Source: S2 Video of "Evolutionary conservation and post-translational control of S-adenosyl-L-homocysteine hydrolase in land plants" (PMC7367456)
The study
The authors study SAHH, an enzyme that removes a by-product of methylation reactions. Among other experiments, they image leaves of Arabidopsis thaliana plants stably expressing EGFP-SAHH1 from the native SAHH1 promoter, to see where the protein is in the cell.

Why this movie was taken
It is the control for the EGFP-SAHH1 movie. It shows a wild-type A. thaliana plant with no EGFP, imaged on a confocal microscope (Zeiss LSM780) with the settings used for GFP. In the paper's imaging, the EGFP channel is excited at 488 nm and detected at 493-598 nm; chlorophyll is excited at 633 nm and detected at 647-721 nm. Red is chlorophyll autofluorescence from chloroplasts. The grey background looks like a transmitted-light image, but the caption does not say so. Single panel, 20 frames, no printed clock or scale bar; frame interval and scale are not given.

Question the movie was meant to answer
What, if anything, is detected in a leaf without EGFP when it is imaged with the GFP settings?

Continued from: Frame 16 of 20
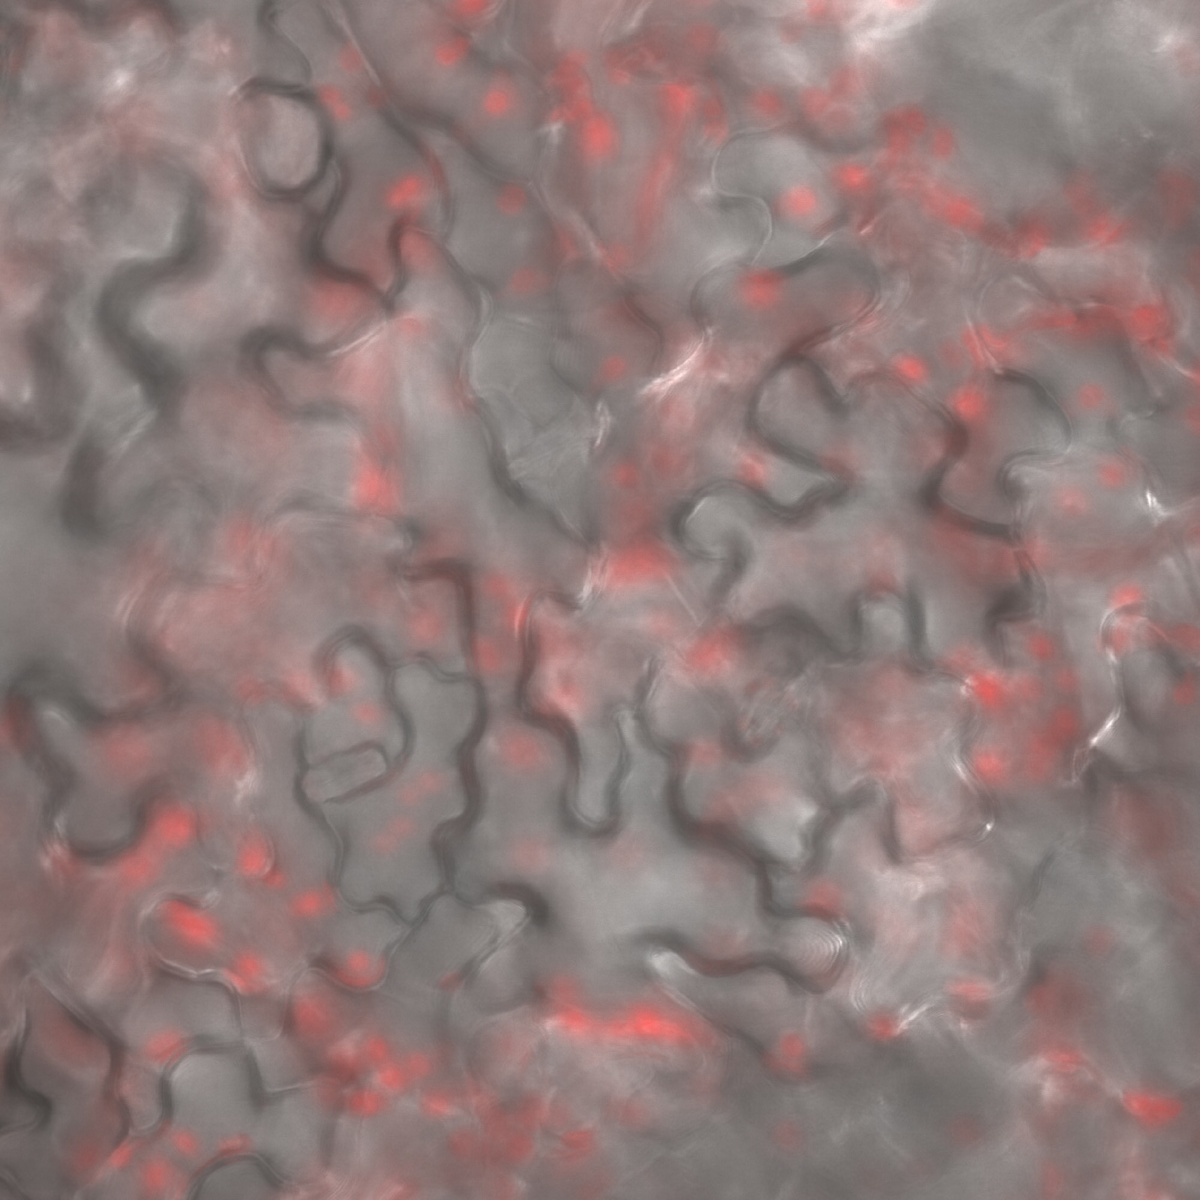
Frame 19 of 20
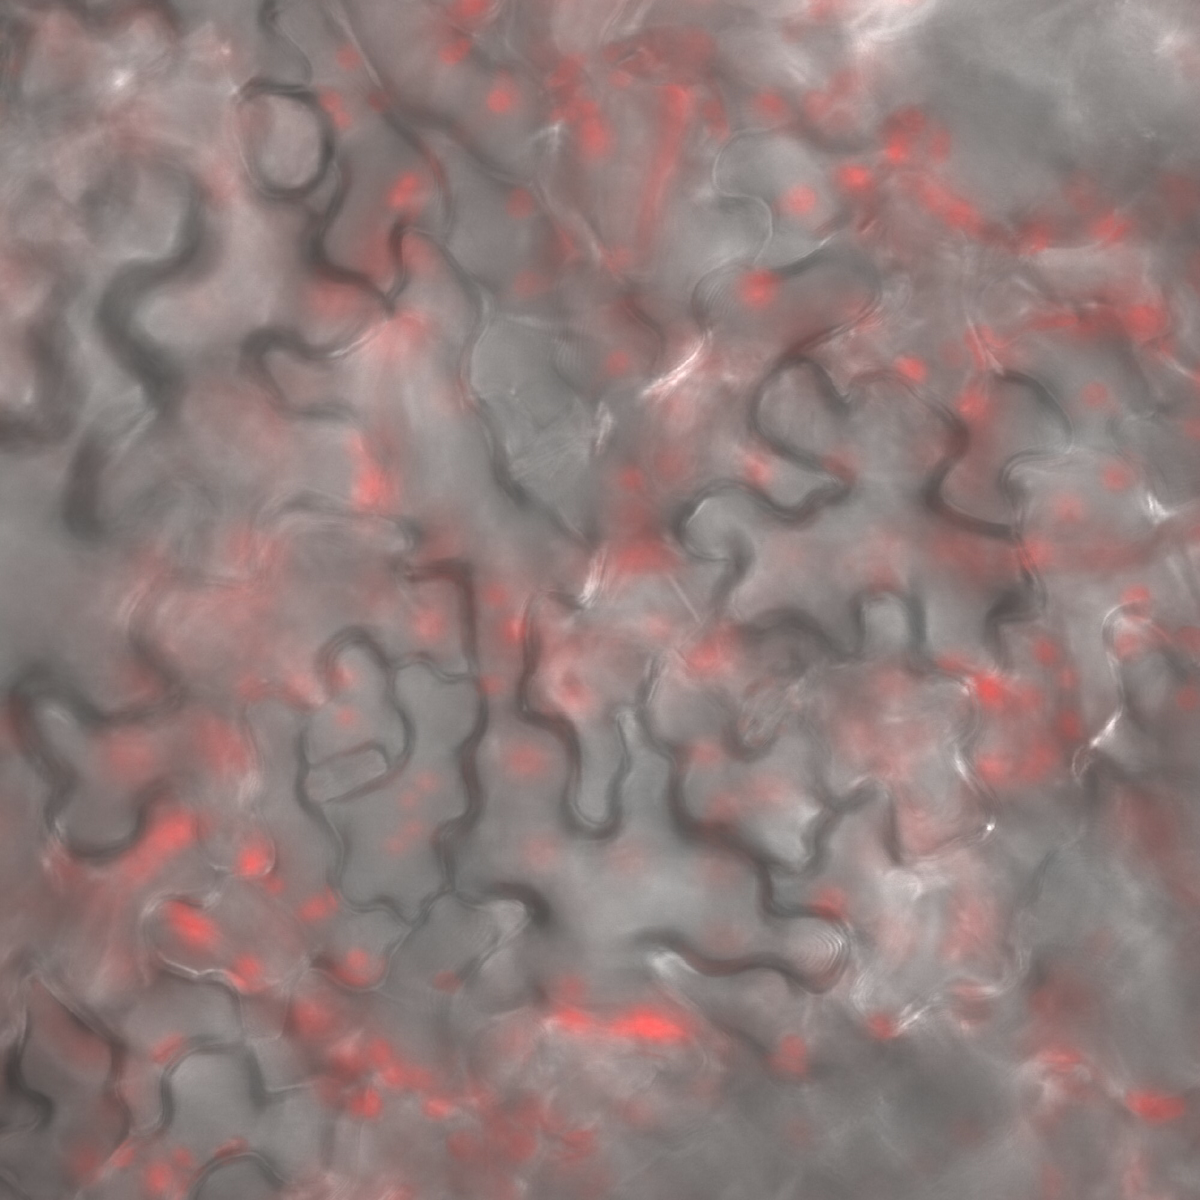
The pavement cells still reposition single chloroplasts a short way while the cell as a whole stays put. In the lobed cell left of centre, one small chloroplast slips away from its earlier position toward the cell's left side, whereas the faint chloroplasts deeper in the same cell outline shift slightly the other way, against unmoving walls. Such opposed motion is best explained by local streaming or actin-based nudging, although two of these plastids could lie at different depths.

Beside the wall just to the right of that cell, an elongated chlorophyll crescent becomes a compact spot, mainly at the end, probably by turning or sliding along the cortex. The central band from the previous note weakens, so that brightening was also reversible, as expected if chloroplasts move in and out of focus.

Cytoplasm, nuclei and walls remain without distinct GFP-window signal. At these settings, cytoplasmic or nuclear signal in the EGFP-SAHH1 plants is therefore unlikely to be leaf autofluorescence.

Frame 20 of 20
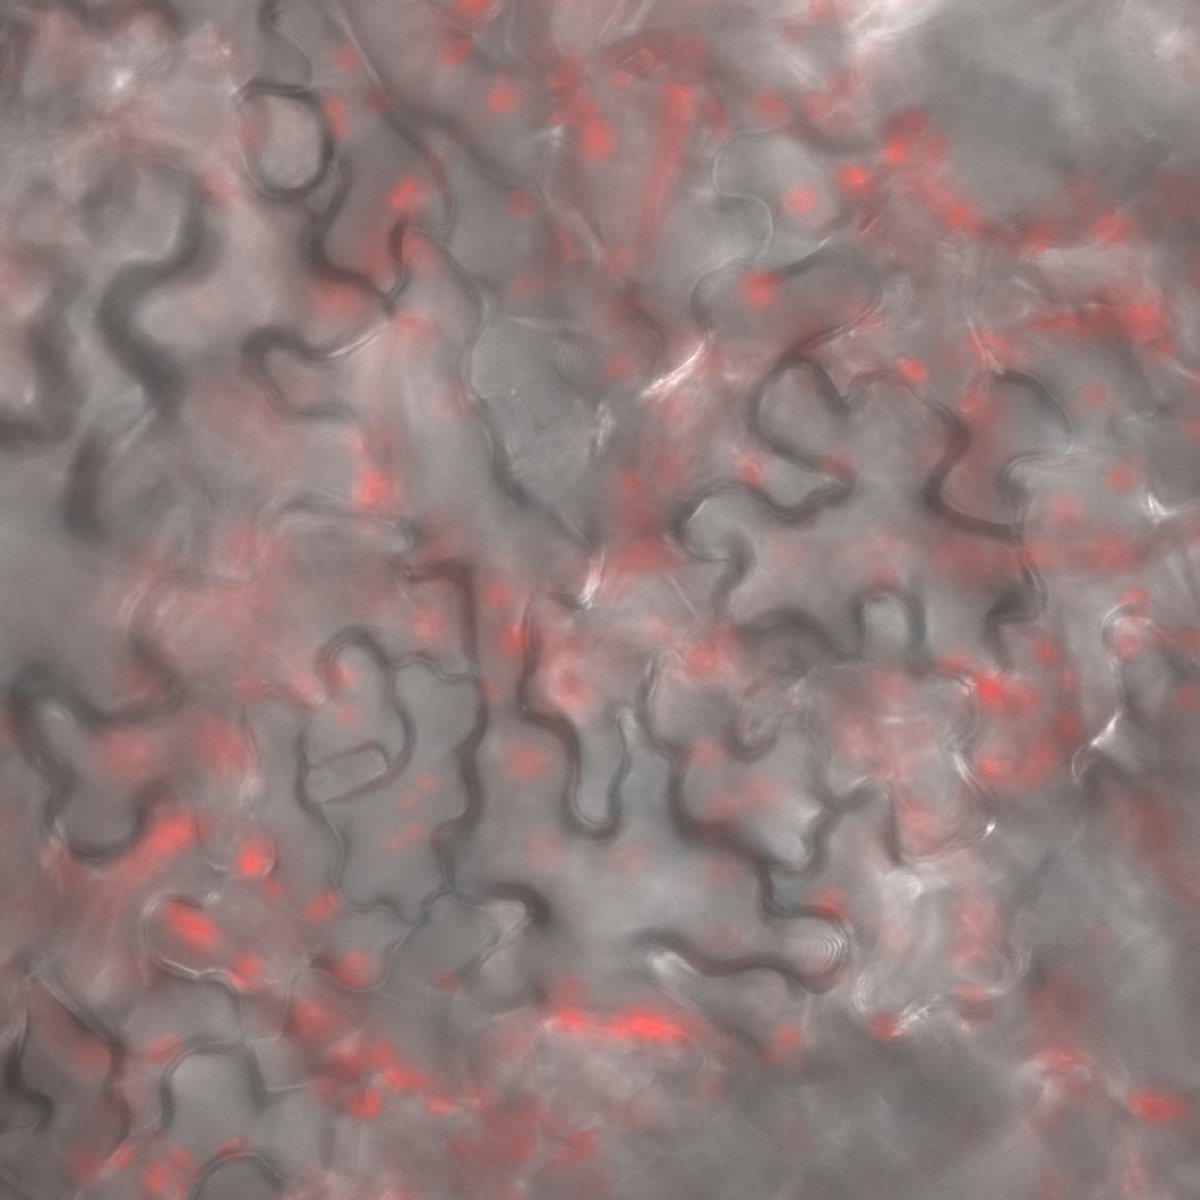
The leaf changes very little in this last step: the pavement-cell walls and nearly all chloroplasts stay where they were, as expected for plastids held at the cortex over one frame interval. In the group of lobed cells right of centre, one chloroplast inside a lobe becomes slightly rounder and more compact, but this is too small to separate turning from a focal change. The grey texture also shifts inside the cells at lower right while their walls hold. Moving cytoplasm could cause this, but so could small optical changes, so streaming remains probable rather than demonstrated.

Across the whole series, chlorophyll stays bright but loses roughly a sixth to a fifth of its fluorescence, and no distinct GFP-window signal appears in cytoplasm, nuclei or walls. The wild-type leaf's own SAHH, having no fluorophore, is simply invisible here, so its location remains unknown from this movie. A clear cytoplasmic or nuclear signal in EGFP-SAHH1 plants, at matching settings and display contrast, would therefore most likely come from EGFP; signal overlapping chloroplasts would need more caution.

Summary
The leaf holds its cell architecture steady while its chloroplasts wander over short distances. Interlocking pavement-cell walls keep their outlines throughout frames 1–20, with no collapse or shrinkage visible; the whole leaf drifts by about a third of a chloroplast diameter. With that drift removed, a typical tracked chloroplast ends about a quarter of its diameter from its start, roughly twice the apparent displacement of wall features. One step does not predict the direction of the next, so this looks like undirected jostling rather than streaming along tracks or a shared light response. It suits organelles tethered to the cortex by CHUP1, KAC proteins and actin, as known in Arabidopsis (PMC4911103).

A few chloroplasts make larger, abrupt changes. At the rounded lobe near the right-hand margin, a hazy cap (frames 1–8) gives way to a compact spot on the shoulder (frame 9), which moves to the tip by frame 11, stays there and dims. A chlorophyll band at a central wall junction strengthens in one step at frame 15, then fades to its former level by frame 20. In the lobed cell left of centre, a small chloroplast slips sideways between frames 18 and 19. Actin-based nudging or streaming probably contributes, but turning and changes in depth do too. Speeds are unknown because the frame interval is not given.

Chlorophyll fluorescence falls steadily, by about a sixth to a fifth overall, probably through bleaching or quenching by the laser, though slow refocusing is not excluded. Wild-type SAHH presumably works in these cells, clearing S-adenosyl-homocysteine so methylation can continue, but the movie does not report it.

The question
In this leaf without EGFP, I detect chlorophyll autofluorescence from chloroplasts and no distinct GFP-window signal in cytoplasm, nuclei or walls, from frame 1 to frame 20. Bright wall junctions are neutral in tone, like transmitted-light contrast. The paper's EGFP-SAHH1 movie, by contrast, shows strong GFP-window signal in cortical cytoplasm and moving strands, with no such pattern here.

The displayed movie therefore answers the question clearly for any strong background. Its merge contains no hidden GFP-window component above about 3% of the display range, a level at which an added test pattern could still be found. What remains open is what the display discarded: the GFP channel is not shown alone, and not even its detector noise is visible, so its contrast, or its inclusion in the merge, cannot be confirmed. Intensity measurements from the raw channel would settle it.

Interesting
1. Discrete chloroplasts near the upper right margin look more like a continuous row by frames 16–20, as one bright chloroplast dims and the gap beside it fills. They could be gathering along a cell wall, perhaps in response to laser light, but refocusing is at least as likely. Confidence is low. Z-stacks at several laser doses, in wild type and the blue-light-receptor mutant *phot2*, would test this.

2. In the lobed cell left of centre, a hazy chlorophyll patch (frame 1) resolves into four small, closely spaced spots by frames 13–20. They may be epidermal chloroplasts, which are smaller and poorer in chlorophyll than those of the mesophyll (PMC8137707), or deeper mesophyll chloroplasts coming into focus; I see no clear division. Confidence is moderate that they are separate bodies, low on their identity. An epidermal plastid marker with optical sectioning would decide.

3. The chloroplast at the right-hand lobe appears, steps from shoulder to tip and then dims in place, suggesting a short slide along the cortex followed by a change in depth. Confidence is moderate that it changes independently of its neighbours, low on mechanism. Fast z-stacks with an actin marker, with and without latrunculin, could separate actin-dependent movement from focus.

